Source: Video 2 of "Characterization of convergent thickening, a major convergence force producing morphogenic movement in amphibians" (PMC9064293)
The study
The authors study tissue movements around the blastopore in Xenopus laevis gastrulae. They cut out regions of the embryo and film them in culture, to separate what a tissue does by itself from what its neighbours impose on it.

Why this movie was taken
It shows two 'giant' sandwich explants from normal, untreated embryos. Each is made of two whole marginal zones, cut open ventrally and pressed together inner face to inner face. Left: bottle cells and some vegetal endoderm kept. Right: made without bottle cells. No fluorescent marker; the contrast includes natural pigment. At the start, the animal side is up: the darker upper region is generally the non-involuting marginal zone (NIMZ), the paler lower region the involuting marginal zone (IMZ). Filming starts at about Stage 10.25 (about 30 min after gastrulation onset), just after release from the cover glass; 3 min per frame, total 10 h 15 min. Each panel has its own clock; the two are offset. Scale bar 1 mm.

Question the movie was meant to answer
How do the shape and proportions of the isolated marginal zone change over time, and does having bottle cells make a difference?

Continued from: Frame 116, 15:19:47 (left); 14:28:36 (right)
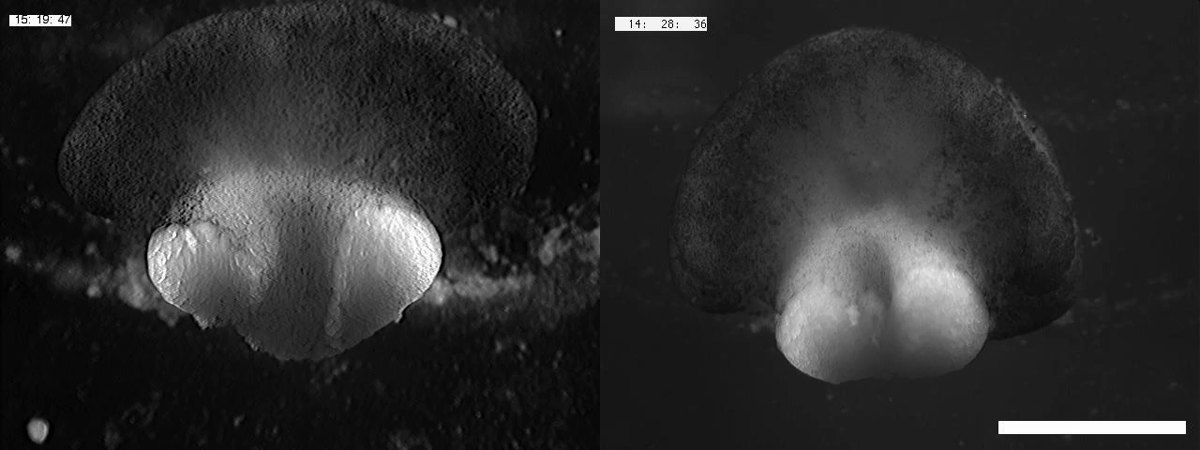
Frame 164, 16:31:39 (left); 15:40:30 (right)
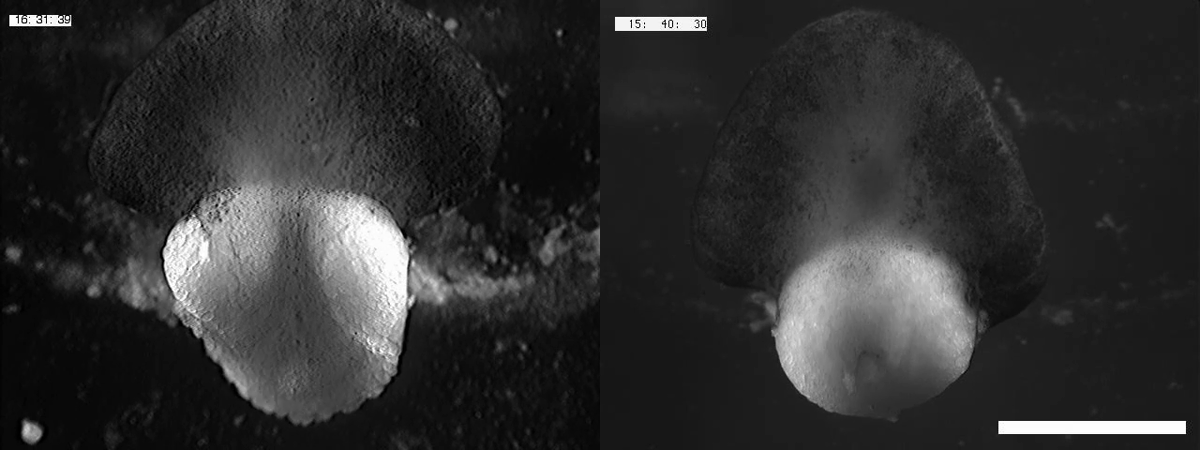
Convergence and extension now clearly run together in both explants, and the NIMZ has joined in narrowing. Over 72 minutes full width falls by about 13-14% in each. On the left, the tongue's tip advances gradually by about 0.34 mm, slowing slightly toward the end, and the mid-length IMZ lengthens by roughly a quarter. Almost all of that comes from a zone about 0.3 mm long just vegetal to the NIMZ border, which nearly doubles in length, while marks farther out on the tongue all move by the same amount. The extending zone therefore sits next to the border and pushes an already extended tongue ahead of it. That fits other work in which intercalation advances progressively toward the posterior (PMC5896886).

On the right, total height rises by about 14%, most of it from the mid-length NIMZ, whose sides slope toward a narrower animal end. That shape fits convergent extension of prospective posterior neural tissue, probably by cell intercalation, though cells are not resolved. The IMZ could also be pulling on the NIMZ. A dark oval at its midline, just animal to the IMZ, deepens and begins to narrow, probably a shallow depression.

On the left, pale cell clumps bordering the tongue move vegetally but away from the midline, so its tip fans out and pushes endoderm aside; the earlier midline shift did not persist. On the right, the lobes merge into a smooth dome, and their furrow fades. The similar narrowing gives no sign that removing bottle cells matters here.

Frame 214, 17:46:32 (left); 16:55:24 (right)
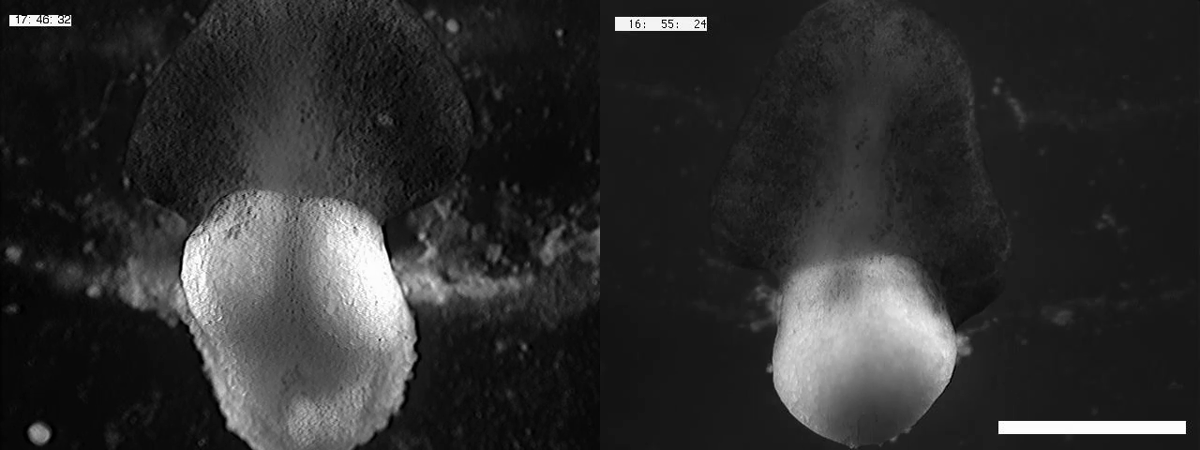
Convergent extension continues in both explants, and the NIMZ is now fully involved, reversing the early pattern in which it barely narrowed. Over 75 minutes its greatest width falls steadily by about 15-16% in each. On the right, the mid-length NIMZ lengthens by at least a tenth, and its pale midline zone narrows to a stripe flanked by pigmented tissue. That fits prospective neural tissue converging on the dorsal midline, probably by mediolateral intercalation, though shading could exaggerate the stripe.

The IMZ narrows too, by about 15% across the left explant's shoulders and 9% on the right. The left tongue grows beyond the field, but surface marks show where it lengthens: those at the nearly fixed NIMZ border move about 0.03 mm vegetally, those 0.4-0.5 mm farther out about 0.28 mm, and those beyond move no more. That zone thus lengthens by about half while the outer tongue is carried ahead of it, as expected if active intercalation stays close to the border. On the right, marks likewise move farther toward the vegetal end, up to about 0.3 mm, and the dome becomes straighter-sided.

The NIMZ-IMZ border moves little on the left, so the IMZ is lengthening itself. Similar NIMZ convergence again gives no sign that removing bottle cells matters.

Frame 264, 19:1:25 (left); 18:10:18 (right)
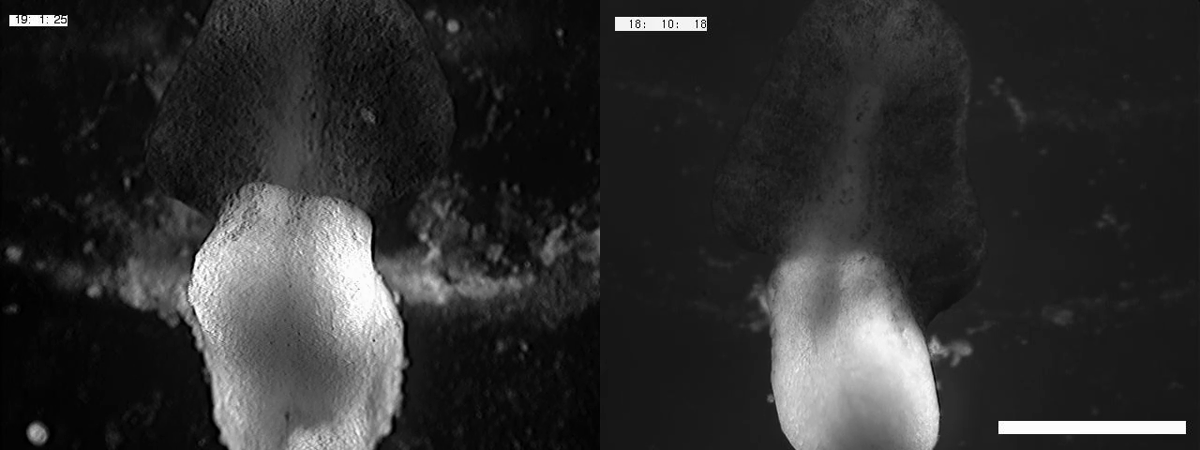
Convergent extension persists in both explants, but the NIMZ is converging more slowly: its greatest width falls about 10-11% over 75 minutes, against 15-16% before. The slowdown is matched in the two explants, so it probably reflects the tissue's own programme.

The right IMZ narrows by about 10%. Its dome becomes a nearly parallel-sided column whose tip leaves the field, having advanced perhaps 0.2 mm judging from the outline. Surface marks are nearly still at the NIMZ-IMZ border and move progressively farther toward the tip, reaching about 0.2 mm, so lengthening is spread along the IMZ, as distributed cell intercalation would produce. A shaded midline furrow at its animal end lengthens and narrows, perhaps where the converging halves meet; underlying notochord could contribute, but is not visible.

On the left, the IMZ shoulders narrow by about 8%, and more near the NIMZ. The pale patch on the tongue moves roughly 0.15 mm vegetally from a nearly fixed border. Marks within about 0.3 mm of the border hardly move, so the zone of lengthening now lies farther out along the IMZ than before.

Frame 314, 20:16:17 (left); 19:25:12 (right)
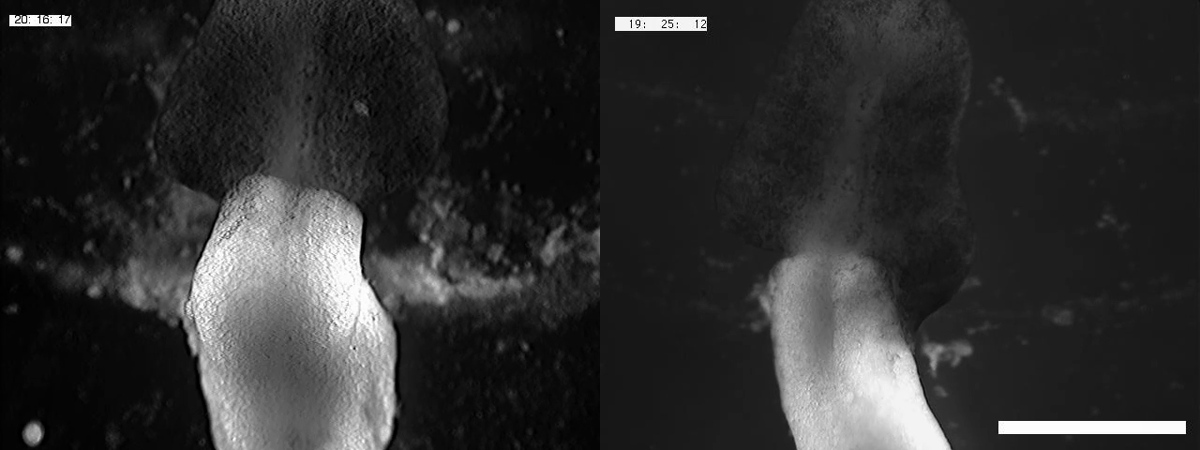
Convergent extension continues in both explants but is winding down, first in the NIMZ. Over 75 minutes its greatest width falls by about 5% on the left and 7% on the right, roughly half the previous loss. The matched slowdown again points to an intrinsic programme, although tissue stiffening or culture ageing could contribute.

The right IMZ still narrows by about 10% and its midline furrow lengthens, as expected if cells keep intercalating toward a midline. The column also bends sideways, mostly in the first half of the interval, toward the flank where the NIMZ hangs lowest. Probably the flanks lengthen unequally, or attached NIMZ restrains one side; contact of the unseen tip could also deflect it.

The left IMZ narrows only about 3% at its shoulders, while the coarse, pale cells along its flanks move vegetally and leave smoother sides behind. Fine-textured IMZ is thus still lengthening past a nearly fixed border, but with both tips out of view total extension cannot be compared.

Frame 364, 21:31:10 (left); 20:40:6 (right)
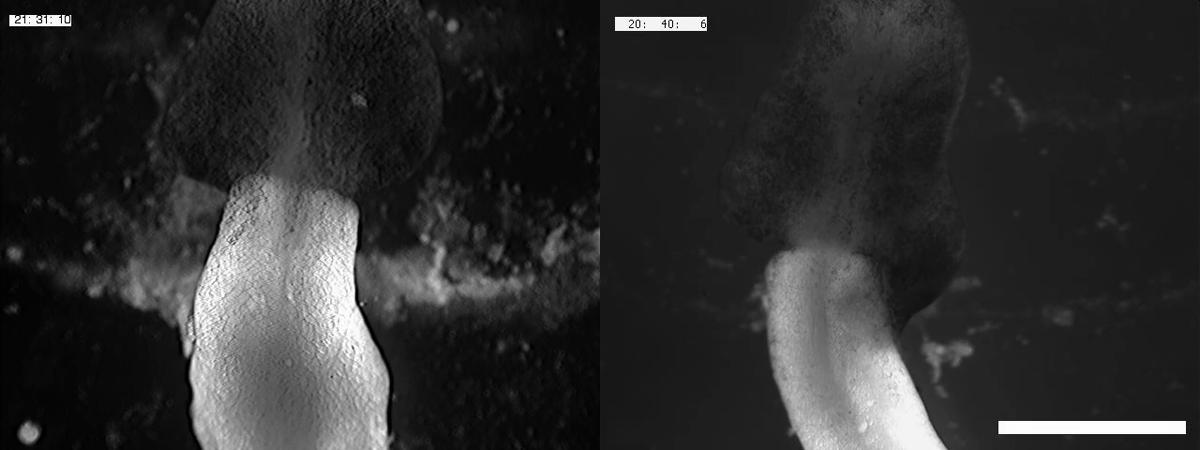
Convergent extension continues, slowly in the NIMZ but still clearly in the IMZ. The NIMZ loses only about 4–5% of its greatest width in 75 minutes on the left, and roughly as much on the right, where dim edges limit precision.

On the left, the IMZ between NIMZ and shoulder narrows by nearly a tenth, so the small shoulder loss I reported earlier understated its convergence. The shoulder on one flank travels about 0.14 mm vegetally, while a mark near the nearly fixed NIMZ border moves about half as far. Such graded displacement fits lengthening distributed along the tissue by intercalation. A midline furrow deepens and extends vegetally, as it did earlier on the right; the surface is probably folding where the converging halves meet, perhaps over unseen notochord.

The right IMZ narrows by perhaps 5% and keeps bending gradually, its midline furrow lengthening and curving with it. That favours continuing unequal flank growth or restraint over one sudden deflection, though contact of the hidden tip remains possible.

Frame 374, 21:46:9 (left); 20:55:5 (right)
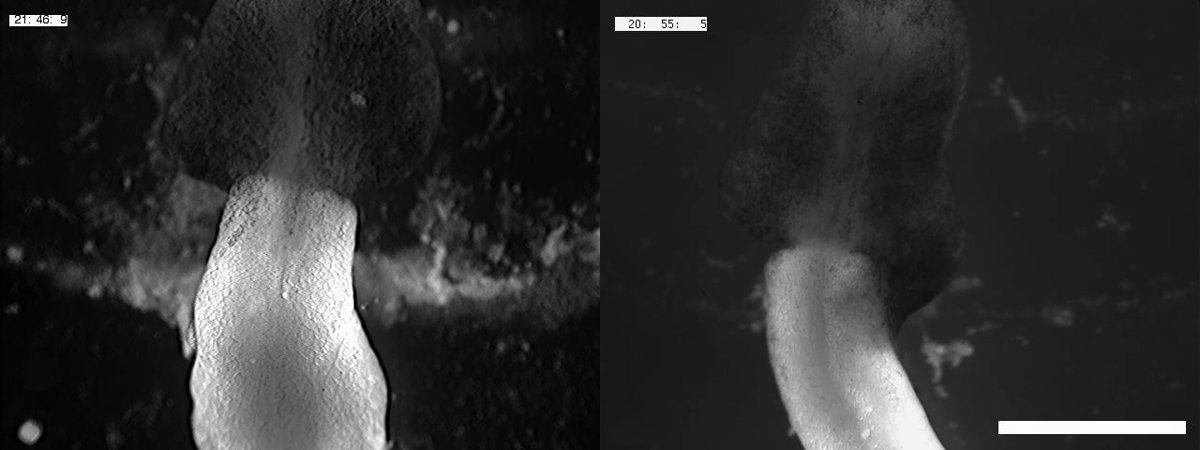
Convergent extension continues slowly in the left IMZ, with little else changing in these 15 minutes. The IMZ just below the NIMZ border narrows by about 1-2%, mostly on one flank. A dark mark in the furrow near that border moves about 0.01 mm vegetally, and tissue on the far flank, nearer the shoulder, about 0.03 mm. The smaller step is close to the measurement limit, but both match the earlier pace and graded pattern, so distributed intercalation probably continues.

The NIMZ does not measurably narrow in either explant, consistent with its winding down. The right IMZ barely changes its width or bend, so the interval adds nothing to the comparison.

Small pale, rounded cells become more conspicuous near the end of the left explant's midline furrow, and similar ones appear beside the right explant's furrow. Converging epithelium may be crowding or extruding cells there, but a folding surface catching light could look the same, and extrusion itself is not resolved.

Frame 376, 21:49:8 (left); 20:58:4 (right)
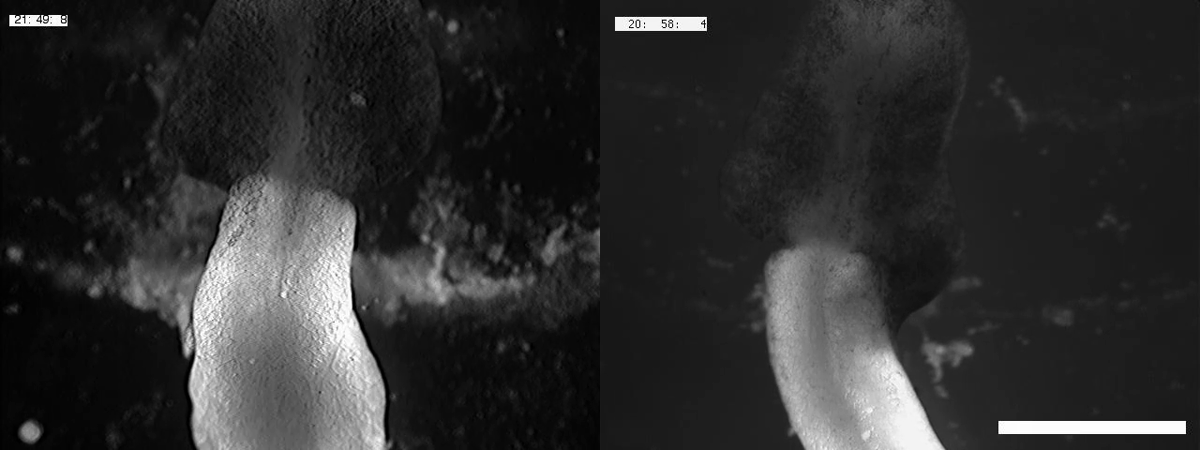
The left IMZ probably continues its slow extension, but only one flank moves enough to detect in these 3 minutes. Tissue on the far flank, near the shoulder, shifts roughly 0.01 mm vegetally and slightly toward the midline, while marks in the furrow and on the opposite flank stay almost still. The IMZ does not measurably narrow; its vegetal part edges sideways by about 0.01 mm. Unequal flank lengthening could bend it slightly, as proposed for the right explant, but so could a small drift, and both steps are near the measurement limit.

The NIMZ and the right explant show no measurable shape change, so the interval neither tests distributed intercalation nor adds to the bottle-cell comparison. The pale, rounded cell at the end of the left furrow remains in place and does not detach, so extrusion is still unsupported.

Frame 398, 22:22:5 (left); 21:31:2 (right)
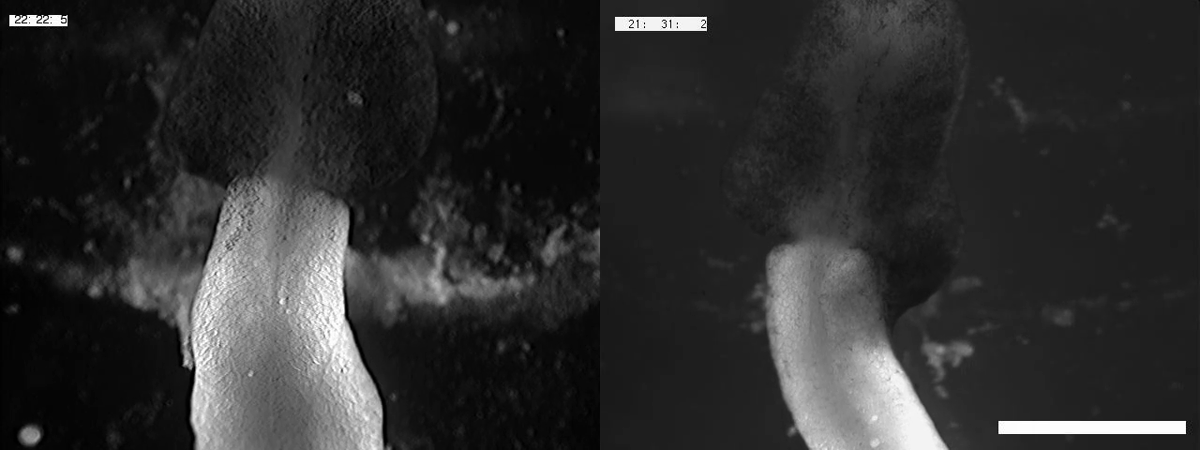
The left IMZ keeps lengthening by slow convergent extension, and this longer interval shows its graded pattern more clearly. Over 33 minutes the NIMZ border stays nearly fixed, while surface marks move vegetally by about 0.03 mm in the upper furrow, 0.035 mm at the pale cell at the furrow's end, and 0.06-0.07 mm near the shoulder. The tissue between them is therefore stretching by roughly 5%, as intercalation distributed along the IMZ would produce; drift would move all marks alike.

Width falls by perhaps 5% near the border and 1-2% farther vegetally. The far flank does most of the moving: its marks also shift about 0.04 mm toward the midline, so the IMZ narrows unequally and bends slightly.

A mark on the left NIMZ edges toward its midline, so convergence there is slow but not finished. The right explant changes too little in width or bend to measure reliably. The pale furrow cell travels with its neighbours and stays attached, so extrusion remains unsupported.

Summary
The isolated marginal zone reshapes itself in two overlapping phases. From the start (12:26 left, 11:17 right), the IMZ shortens mediolaterally while the NIMZ barely narrows, bending each flat strip into an arc by 12:56 and 12:05. The left dorsal midline does not lengthen over that time, so tissue probably goes into depth, as in convergent thickening. Early recoil may contribute, but persistence over more than an hour argues for active force.

Extension then builds gradually. Surface marks spanning the NIMZ-IMZ border at the dorsal midline separate by 25-30% by 13:47 and 12:56, and by about 45% more by 14:44 and 13:53, almost equally in both explants. A dorsal IMZ tongue emerges on the left from about 14:04, with a similar advance between the right lobes, as the dark bottle-cell-like line breaks up at mid-length. With no embryo to roll into, the IMZ extends outward. The NIMZ narrows strongly by 16:32 and 15:41, fastest over the next 75 minutes, then slows, while the IMZ continues to the end. On the left, lengthening is first concentrated in a zone beside the NIMZ border, carrying the outer tongue ahead of it, and later becomes spread along the IMZ. Mediolateral intercalation in deep cells is the likely engine, known from other work (PMC5896886) but hidden here.

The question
The shape change is shown clearly. Both strips begin roughly 3 mm wide and 1 mm high. By the end the NIMZ is about 1.5 mm wide on the left and 1.3 mm on the right, the IMZ is a narrower column, and height exceeds the 2.4 mm field. Compare the first frames, 12:56/12:05, 15:17/14:26 and 22:22/21:31.

The bottle-cell question is answered partly. The explant made without them arcs, converges and extends similarly, so the bottle cells that were removed are not required. However, a dark line like the left one appears along its vegetal boundary from about 11:53, so some may have remained or formed later. A modest effect on rate cannot be excluded: there is one explant per condition, retained endoderm also differs, the clocks are offset and the tips leave view. Convergent thickening is inferred, because depth is unseen.

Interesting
1. The NIMZ converges late, then slows in step in both explants: about 15–16%, 10–11% and 5–7% per successive 75 minutes. This could reflect an intrinsic timer or pulling by the IMZ. The pattern is fairly certain, the cause is not. Culture NIMZ alone, and separate it from IMZ at different stages.

2. Pale lobes bulge below a dark line that spreads along the vegetal boundary in both explants, and dorsal tissue then advances between them. The lobes may be endoderm that slows narrowing, or deep cells uncovered by a contracting surface; the line may be bottle cells or only a groove. The shapes are clear, their identities are guesses. Label apical actomyosin, section both explants, and remove endoderm while keeping bottle cells.

3. IMZ midline furrows lengthen in both explants, and the right column bends. Furrows might overlie notochord; bending might reflect unequal flank extension or NIMZ restraint. Both shapes are clear, but the explanations are uncertain. Label notochord, section explants, track flank cells, and release the attached NIMZ in a wider field.

